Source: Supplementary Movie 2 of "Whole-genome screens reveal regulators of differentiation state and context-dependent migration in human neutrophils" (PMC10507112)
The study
The authors use HL-60 human leukemia cells, differentiated with DMSO into neutrophil-like cells (dHL-60), and knock down genes by CRISPRi (dCas9-KRAB plus an sgRNA) to test which ones matter for proliferation, differentiation and migration. Individual knockdown lines are then filmed.

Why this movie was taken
It compares dHL-60 cells on fibronectin-coated coverslips, in medium with serum. Three lines are shown: a control sgRNA, an sgRNA targeting FLCN (folliculin) and an sgRNA targeting LAMTOR1 (a Ragulator subunit); both genes act in mTORC1 signalling. Three panels lie side by side. They are not labelled in the frames; the legend lists control, FLCN, LAMTOR1, probably left to right. High-magnification phase contrast, no fluorescent marker; grey levels and bright halos are optical contrast, not a reporter. The printed clock runs from 0 to 72 sec over 73 frames, about 1 s apart. Scale bar 10 µm, applying to all panels.

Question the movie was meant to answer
How do cell shape, contact with the substrate and movement compare between control cells and the two knockdown lines?

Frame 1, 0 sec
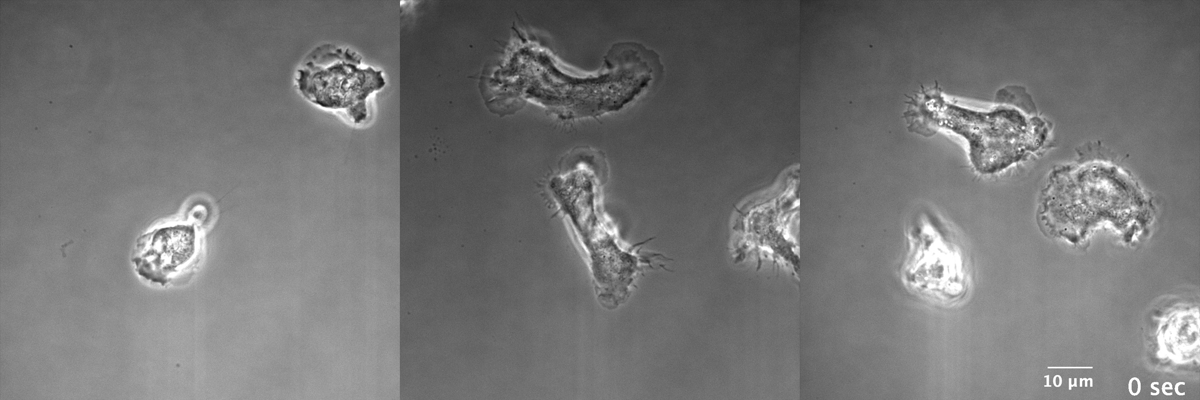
These neutrophil-like dHL-60 cells crawl by pushing out an Arp2/3-branched actin sheet at the front while myosin II contracts the rear. Integrins grip the fibronectin, and their bonds must release at the back for the cell to advance quickly. FLCN and LAMTOR1 act upstream, at the lysosome: Ragulator, which includes LAMTOR1, anchors the Rag GTPases that recruit mTORC1, and FLCN is a GAP for RagC/D. The movie asks whether losing either one shifts the balance between adhesion and detachment.

At the start, the two compact control cells have small contact areas; the same two cells carry the control label in the study's companion movie, but which knockdown is which still rests on the legend's order. One control cell has a rounded, halo-edged knob, probably partly off the glass, with very fine threads running away from it, so it is more likely a tail than a forward protrusion. The other has a thin ruffling sheet along one side and dark, pinched corners on the other. The FLCN-knockdown cells are stretched out, with thin lamellae at their ends and fine spikes along their margins, which could be retraction fibres left at persistent adhesions or filopodia. Two LAMTOR1-knockdown cells are similarly flat and spiky, but two others are thick and phase-bright, so they are poorly spread and the phenotype is not uniform. The broad footprints suggest stronger or longer-lasting adhesion, but one frame with few cells cannot show whether these cells move more slowly.

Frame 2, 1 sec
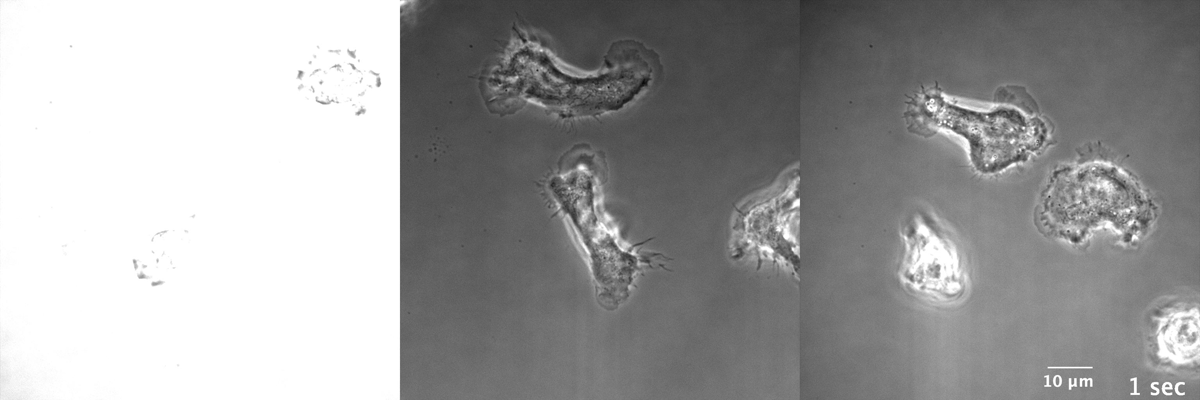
Both knockdown lines keep their overall form and grip over this second, but their edges are not silent. The lower FLCN-knockdown cell pushes its end lamella forward by roughly half a micrometre or more, a step that actin polymerisation at the edge could easily produce, while its body stays where it was. The other stretched FLCN-knockdown cell keeps its end lamellae and marginal spikes, and the LAMTOR1-knockdown cells keep their mix of flat, spiky and thick, phase-bright forms. Neutrophil-like cells commonly crawl at around 10 µm per minute, so one second of crawling at that pace would carry a body only about 0.2 µm, barely detectable at this scale. Spikes that persist for one second do not separate retraction fibres from filopodia, since either can last longer than that.

The control cells have not detached or died: their panel is overexposed in this frame, and only remnants of their dark outlines show. Their protrusions cannot be judged here, so the comparison between lines has to wait for later frames.

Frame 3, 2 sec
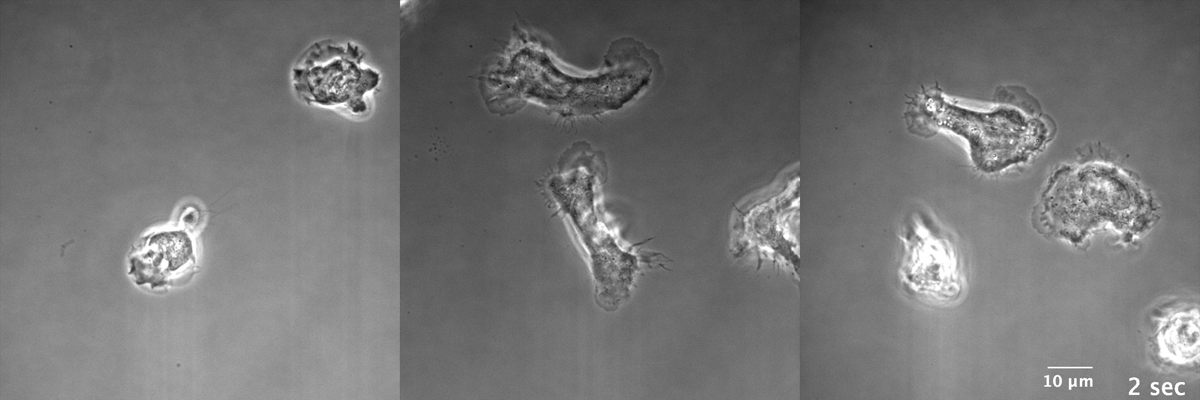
The control cells are intact, attached and already crawling: since the start each has shifted by roughly 1.5 to 2 µm. The lower one moves directly away from the very fine threads that run back over the glass from its rounded, halo-ringed knob. Threads like these are typically retraction fibres, membrane tethers left at old integrin contacts as the rear pulls in. The knob is therefore probably a uropod, the myosin II-contracted tail, and the dark, uneven ruffles at the opposite end would be the actin-driven front. The other control cell ruffles along several sides, but its thin sheet lies broadly opposite its dark, pinched corners, so a front-to-back axis may be forming.

The flat knockdown cells keep their bodies and spikes in place. The lower FLCN-knockdown cell extends one end lamella by about 1 µm and lifts a faint rounded flap at its waist, so its actin machinery is active. The phase-bright LAMTOR1-knockdown cell shifts by up to about 1 µm, too little to call migration yet.

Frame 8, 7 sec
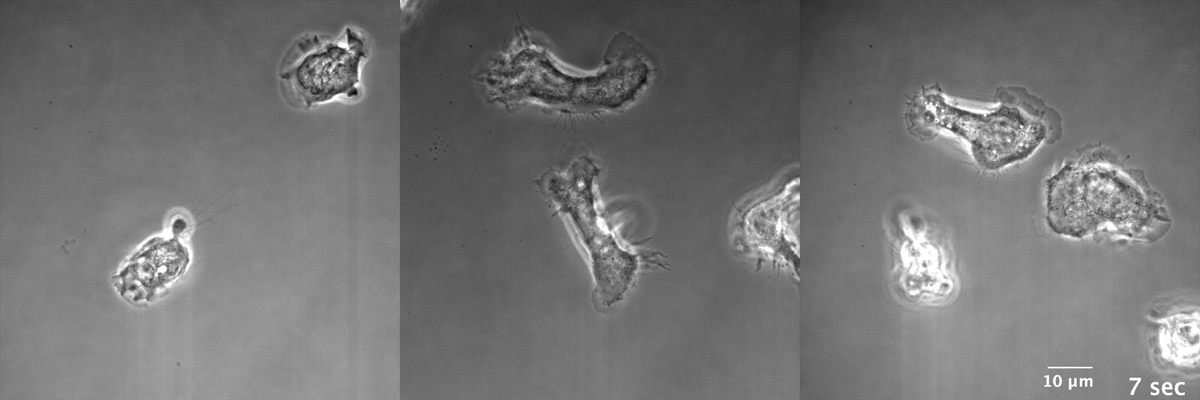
The control cells are clearly crawling, with front protrusion and rear retraction coupled. In five seconds the lower cell's leading edge advances roughly 3 to 4 µm and its knob follows by about 3 µm, while the fine threads stay on the glass behind. This supports reading the knob as a uropod and the threads as retraction fibres, with the rear grip releasing as the front extends. The upper control cell also shifts about 3 µm, its thin lamella leading. By the printed clock they travel at more than 30 µm per minute, fast for neutrophil-like cells.

Both fully visible FLCN-knockdown cells stay nearly in place. The lower one extends its upper lamella until about 3 seconds and then draws it in, while a rounded flap spreads from its waist, so actin-driven protrusion continues without net travel, probably because adhesions hold the body.

The broad LAMTOR1-knockdown cell loses the thin lamella on the side facing its phase-bright neighbour, fills its lower notch and extends slightly on the opposite side. It is remodelling actively without clear migration so far. The phase-bright neighbour is different: its trailing side draws in by 1 to 2 µm and its body follows, so the least spread cell of this line is on the move.

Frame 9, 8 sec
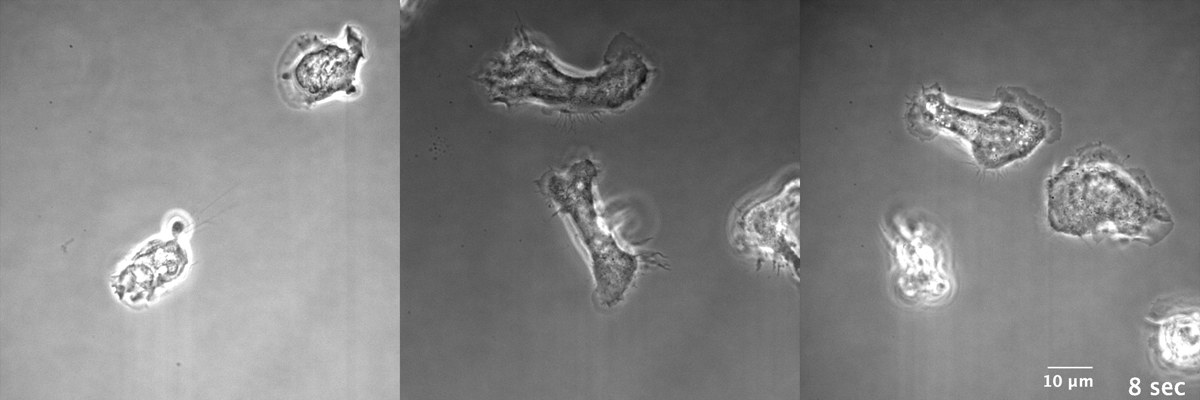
The lower control cell keeps crawling with its front and rear coupled. Its uropod moves about half a micrometre toward the body in this second, close to the earlier pace. The retraction fibres still run out behind it to about the same places on the glass, so their far ends probably remain attached while membrane is drawn out between them and the advancing rear. At the front the advance is similarly small, but the dark folds rearrange, as expected if Arp2/3-driven ruffles rise and collapse faster than the cell travels. The brighter interior is an exposure change, not a change in the cytoplasm.

The stretched FLCN-knockdown cells hold position. The rounded flap at the lower cell's waist persists without pulling the body along. The broad LAMTOR1-knockdown cell reshapes its lower margin and pointed end slightly. Its phase-bright neighbour reshapes its top and draws its trailing side in by about 0.7 µm, continuing its earlier drift of position. Flat cells with active edges but fixed bodies fit anchorage, though one second cannot establish stronger adhesion.

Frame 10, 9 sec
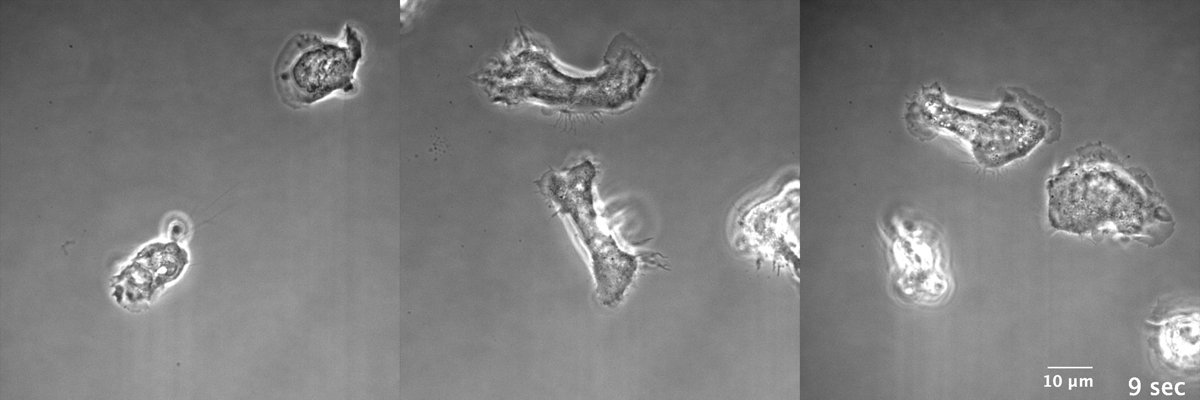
Both control cells keep crawling, and the upper one now shows a clear front-to-back axis. Its broad, thin lamella leads, with the edge advancing roughly half a micrometre, and the cell body and the dark, pinched structures at the opposite side follow by about the same amount. Actin polymerisation and rear contraction probably stay matched, so the cell advances without lengthening. A dark spot within the lamella moves less than the edge, so it could be a ruffle or a substrate-linked structure; phase contrast cannot tell.

The lower control cell's uropod also moves about half a micrometre, while its retraction fibres hold their paths on the glass, consistent with far ends that are still attached.

The FLCN-knockdown cells and the flat LAMTOR1-knockdown cells keep their outlines, spikes and lamellae almost unchanged. The phase-bright LAMTOR1-knockdown cell again draws in its trailing side by about half a micrometre, a step similar to the control cells'. The contrast in travel therefore holds for the flat, spread cells, but a second of stillness does not show whether adhesion or weak polarity holds them.

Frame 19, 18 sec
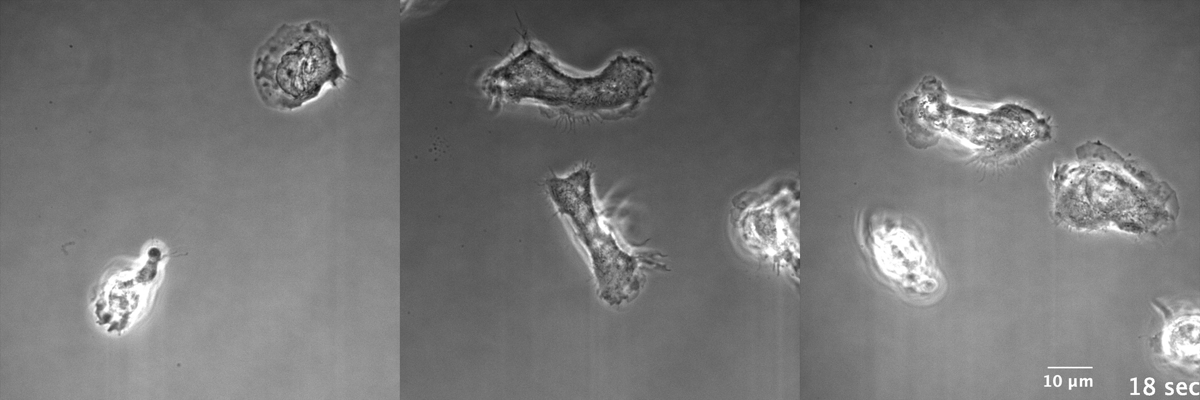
The control cells keep crawling as their rears release. The lower one's leading edge gains roughly 7 µm in nine seconds while its uropod travels 7 to 8 µm and narrows to a dark bulb on a neck, probably under myosin II contraction. The two long threads were still plain at about 13 seconds; now short threads stand out beside the bulb and a long one is only faintly visible, so some grip has probably been lost while at least one tether may remain. The upper cell's lamella advances 5 to 6 µm as its pinched rear tail is absorbed, leaving it rounder and better spread.

The FLCN-knockdown cells withdraw thin membrane from their ends without comparable travel. Spikes become exposed as the lower cell's upper end pulls in, favouring retraction fibres at lasting adhesions over filopodia there. Its waist flap breaks into hazy folds, probably off the glass and unable to provide traction.

The LAMTOR1 line is not static: the stretched cell loses the lamella nearest the broad cell and expands the opposite one, perhaps shifting its polarity. The phase-bright cell becomes oval and shifts about 4 µm, perhaps because it is weakly attached.

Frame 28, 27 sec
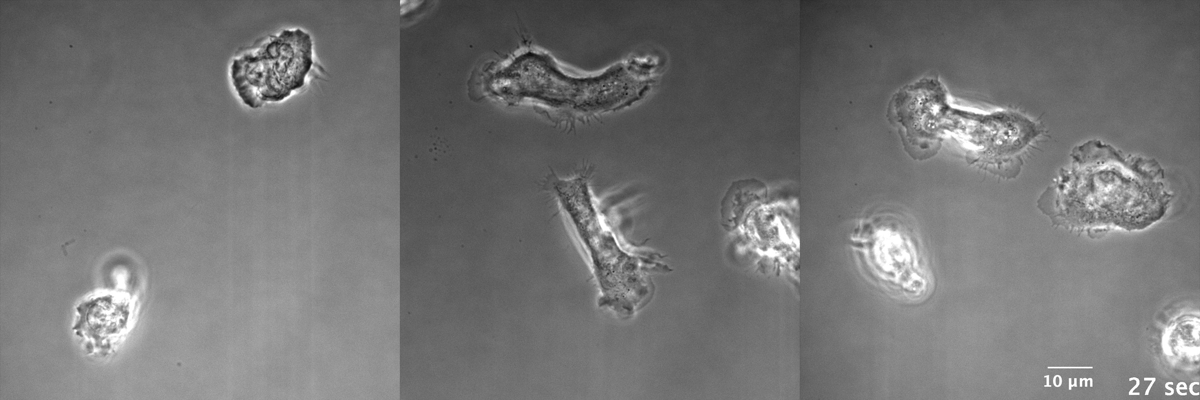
The lower control cell frees its tail from the glass while its front keeps advancing. Its front gains 6 to 7 µm in nine seconds and the uropod covers about 9 µm, so the cell shortens. The uropod turns from a sharp, dark knob into a bright, blurred one between about 21 and 23 seconds, as expected if it lifts out of focus after losing its last grip. A long, straight fibre lies behind it through these seconds, and its far stretch still marks the glass after the lift-off, so that end probably stays stuck where the cell once held. The upper control cell's rear moves slightly more than its front, compacting the cell as its broad lamella folds into dark ruffles and baring short retraction fibres, probably through myosin II contraction.

The knockdown cells do protrude: the upper FLCN-knockdown cell spreads a thin lamella at one end while the other narrows, and the stretched LAMTOR1-knockdown cell shifts 2–3 µm, exposing spikes behind. Their travel remains smaller, favouring slow release over failed actin assembly, although unstable polarity could contribute: the broad LAMTOR1-knockdown cell extends and loses a lamella on one side, then spreads another opposite.

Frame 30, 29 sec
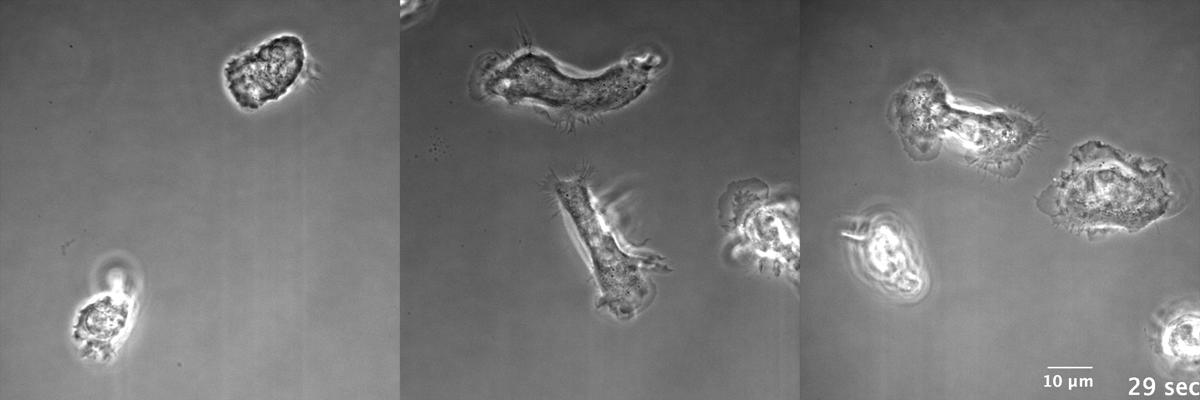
The upper control cell keeps its forward and rear movement matched. Its front gains about 1.5 µm in two seconds and its rear follows by about the same, so it stays compact. The retraction fibres behind it look shorter and less sharp, as if their grip is being lost or they are being drawn in. The lower control cell's front advances only about 1 µm while its lifted uropod shifts sideways, so its tail is no longer gaining on the front. This fits a free tail that no longer holds the cell back.

The flat knockdown cells' edges remain active, with little body travel. The FLCN-knockdown cell at the panel edge spreads its rounded lamella about 1 µm. The broad LAMTOR1-knockdown cell gains a faint veil on its outer side, either very thin membrane or a fold above the glass. Its phase-bright neighbour lengthens a slender process by about 2 µm, probably by actin-driven extension, while its trailing side draws in by about 1 µm. This cell therefore resumes its advance after a slower stretch, with the process reaching out ahead of the body.

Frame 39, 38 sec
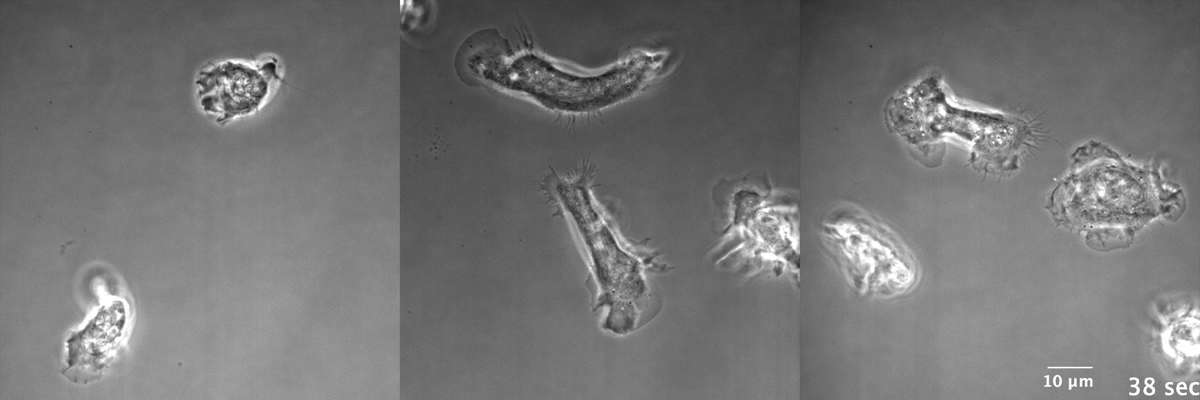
The control cells keep renewing their polarity as they travel. The upper cell gains about 6–7 µm at its front; its rear first tapers onto two short retraction fibres, then rounds into a bright-edged knob, probably a new uropod pulled in by myosin II and lifting off. The lower cell spreads a thin, ribbed lamella from about 34 seconds, and its front (about 5 µm) slightly outruns its detached knob, so the cell re-lengthens.

The FLCN-knockdown cells protrude but stretch. The upper one extends at both ends and thins; the lower one withdraws its waist flap and spreads its lower lamella about 4 µm while the spiky upper end stays put. Slow release probably makes protrusion into elongation. The stretched LAMTOR1-knockdown cell likewise thins at the waist between held ends, while the broad one loses one lamella and spreads another elsewhere, supporting unstable polarity.

The phase-bright LAMTOR1-knockdown cell's process stops lengthening around 34 seconds, then the body fills in behind it as the far side retreats about 2 µm: extension now brings modest movement, perhaps because this cell grips weakly.

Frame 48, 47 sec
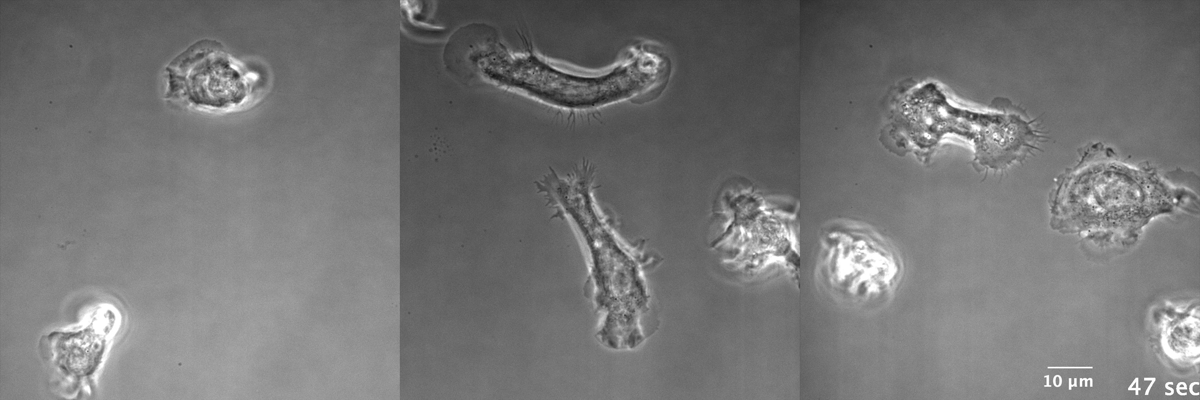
The control cells complete another release at the rear. The upper cell's knob turns from dark and sharp to bright and blurred between about 42 and 45 seconds, as the lower cell's did at its last lift-off, and the front meanwhile advances about 6 µm with a new thin lamella along one side. The lower cell draws its detached knob into a broad, bright rear, probably by myosin II contraction, and begins to turn: from about 42 seconds a new lamella spreads on its flank while its former front curls into bright folds. Two fronts now compete in this cell too.

The FLCN-knockdown cells still turn protrusion into elongation: the lower one gains about 3–4 µm at its leading lamella while its opposite end stays spiked to the glass, although the spike cluster at its waist starts to fold inward. The upper one also spreads a lamella at its formerly tapered end, giving it competing fronts, and its other lamella advances about 3 µm until it borders a passing phase-bright cell.

The stretched LAMTOR1-knockdown cell remains held at both ends, and the broad one flattens without clear travel. In the phase-bright cell, the far end retreats about 4 µm, then the process collapses between 44 and 46 seconds, leaving it rounded. The leading process was therefore transient, although the cell moved on; weak grip and cortical contraction could explain this.

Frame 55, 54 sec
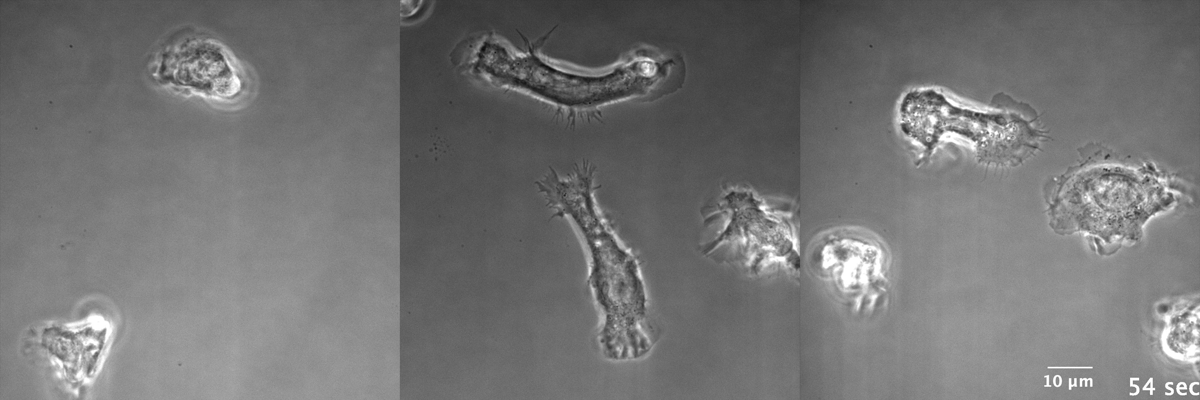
The control cells pull in their freed tails while one of them changes course. The upper cell advances about 4 µm as its blurred knob merges into a rounded rear. The lower one turns triangular because its flank lamella becomes the new, ribbed front, gaining about 3 µm, while its former front stays folded and begins to lose ground. The knob shortens, probably through myosin II contraction.

The upper FLCN-knockdown cell's competing fronts begin to resolve: one lamella gains 2 to 3 µm while the other, which had reached a passing cell, withdraws by about 4 µm from about 49 seconds as that neighbour also draws back. Contact inhibition could explain this as well as unstable polarity, but phase contrast cannot prove contact. Fibres lengthen beside the withdrawing end, favouring retraction fibres over filopodia there. The lower cell's waist spikes, held for over 40 seconds, have folded into the body by about 50 seconds, so lasting attachments can let go, yet its opposite end stays pinned. In the panel-edge cell, the rounded lamella withdraws to a jagged, spiky margin.

The stretched LAMTOR1-knockdown cell is no longer held at both ends: one retracts about 4 µm and thickens, while the spiky end stays anchored and adds a thin lamella. Release is therefore possible but probably delayed. The phase-bright cell pushes out finger-like projections from about 51 seconds, so its rounding was also transient.

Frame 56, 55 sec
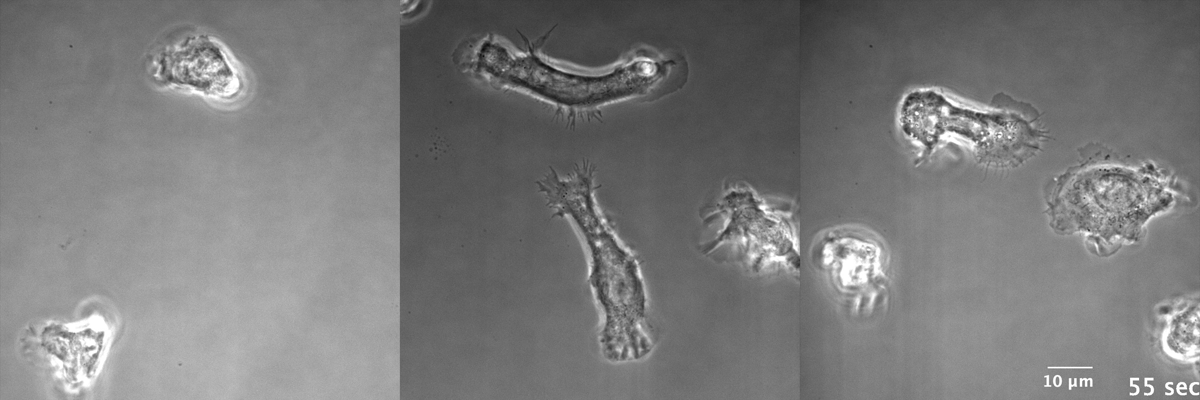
The control cells move on by small steps in this second. The upper cell's body shifts by up to about 0.5 µm, close to its established pace, and its faint front margin changes by a barely resolvable amount. Its bright rear remnant looks less distinct from the body, but the exposure rises in this frame and saturates it, so further absorption of the freed tail cannot be judged here. The lower control cell keeps its triangular shape as the ribbed margin on its former flank creeps outward by about half a micrometre, continuing its turn.

The FLCN-knockdown cells keep their elongated forms and spiky anchored ends, with no measurable travel. The flat LAMTOR1-knockdown cells hold their outlines too, but the phase-bright one rearranges its body and finger-like projections without clearly moving away. Its cortex is therefore active, though phase contrast cannot show whether those fingers touch the fibronectin. One more second leaves the contrast in travel intact but does not separate delayed release from unstable polarity.

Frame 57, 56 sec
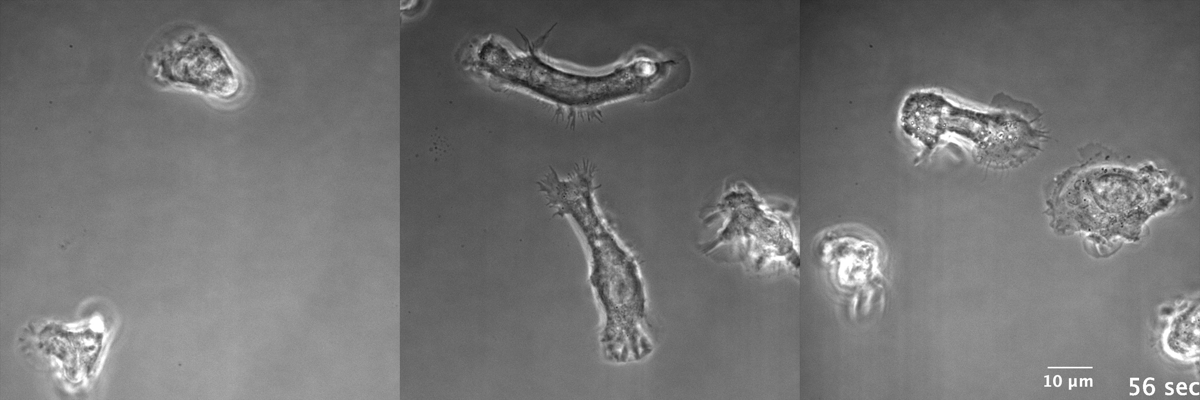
The control cells change little in this second. The upper cell's rear remnant and body hold almost the same position, with at most a few tenths of a micrometre of spread at the faint front margin, near the limit of detection. Its freed tail is therefore not being drawn in at a perfectly steady rate. The remnant's lower brightness follows a drop in exposure across the panel, so it does not show further merging with the body. The lower cell's ribbed margin gains a few tenths of a micrometre more.

The LAMTOR1-knockdown cells show the clearest edge activity. The broad cell's lower margin still carries the rounded, hazy-edged lobe into which its spread lower lamella has been folding for several seconds. A lobe that forms from a flat lamella is more likely a ruffle curling off the glass than a bleb, although phase contrast cannot settle it. The phase-bright cell's fingers rearrange and its interior shifts, without clear body travel. The FLCN-knockdown cells keep their spiky, anchored outlines. Membrane activity without displacement continues in both lines, but this interval does not reveal its cause.

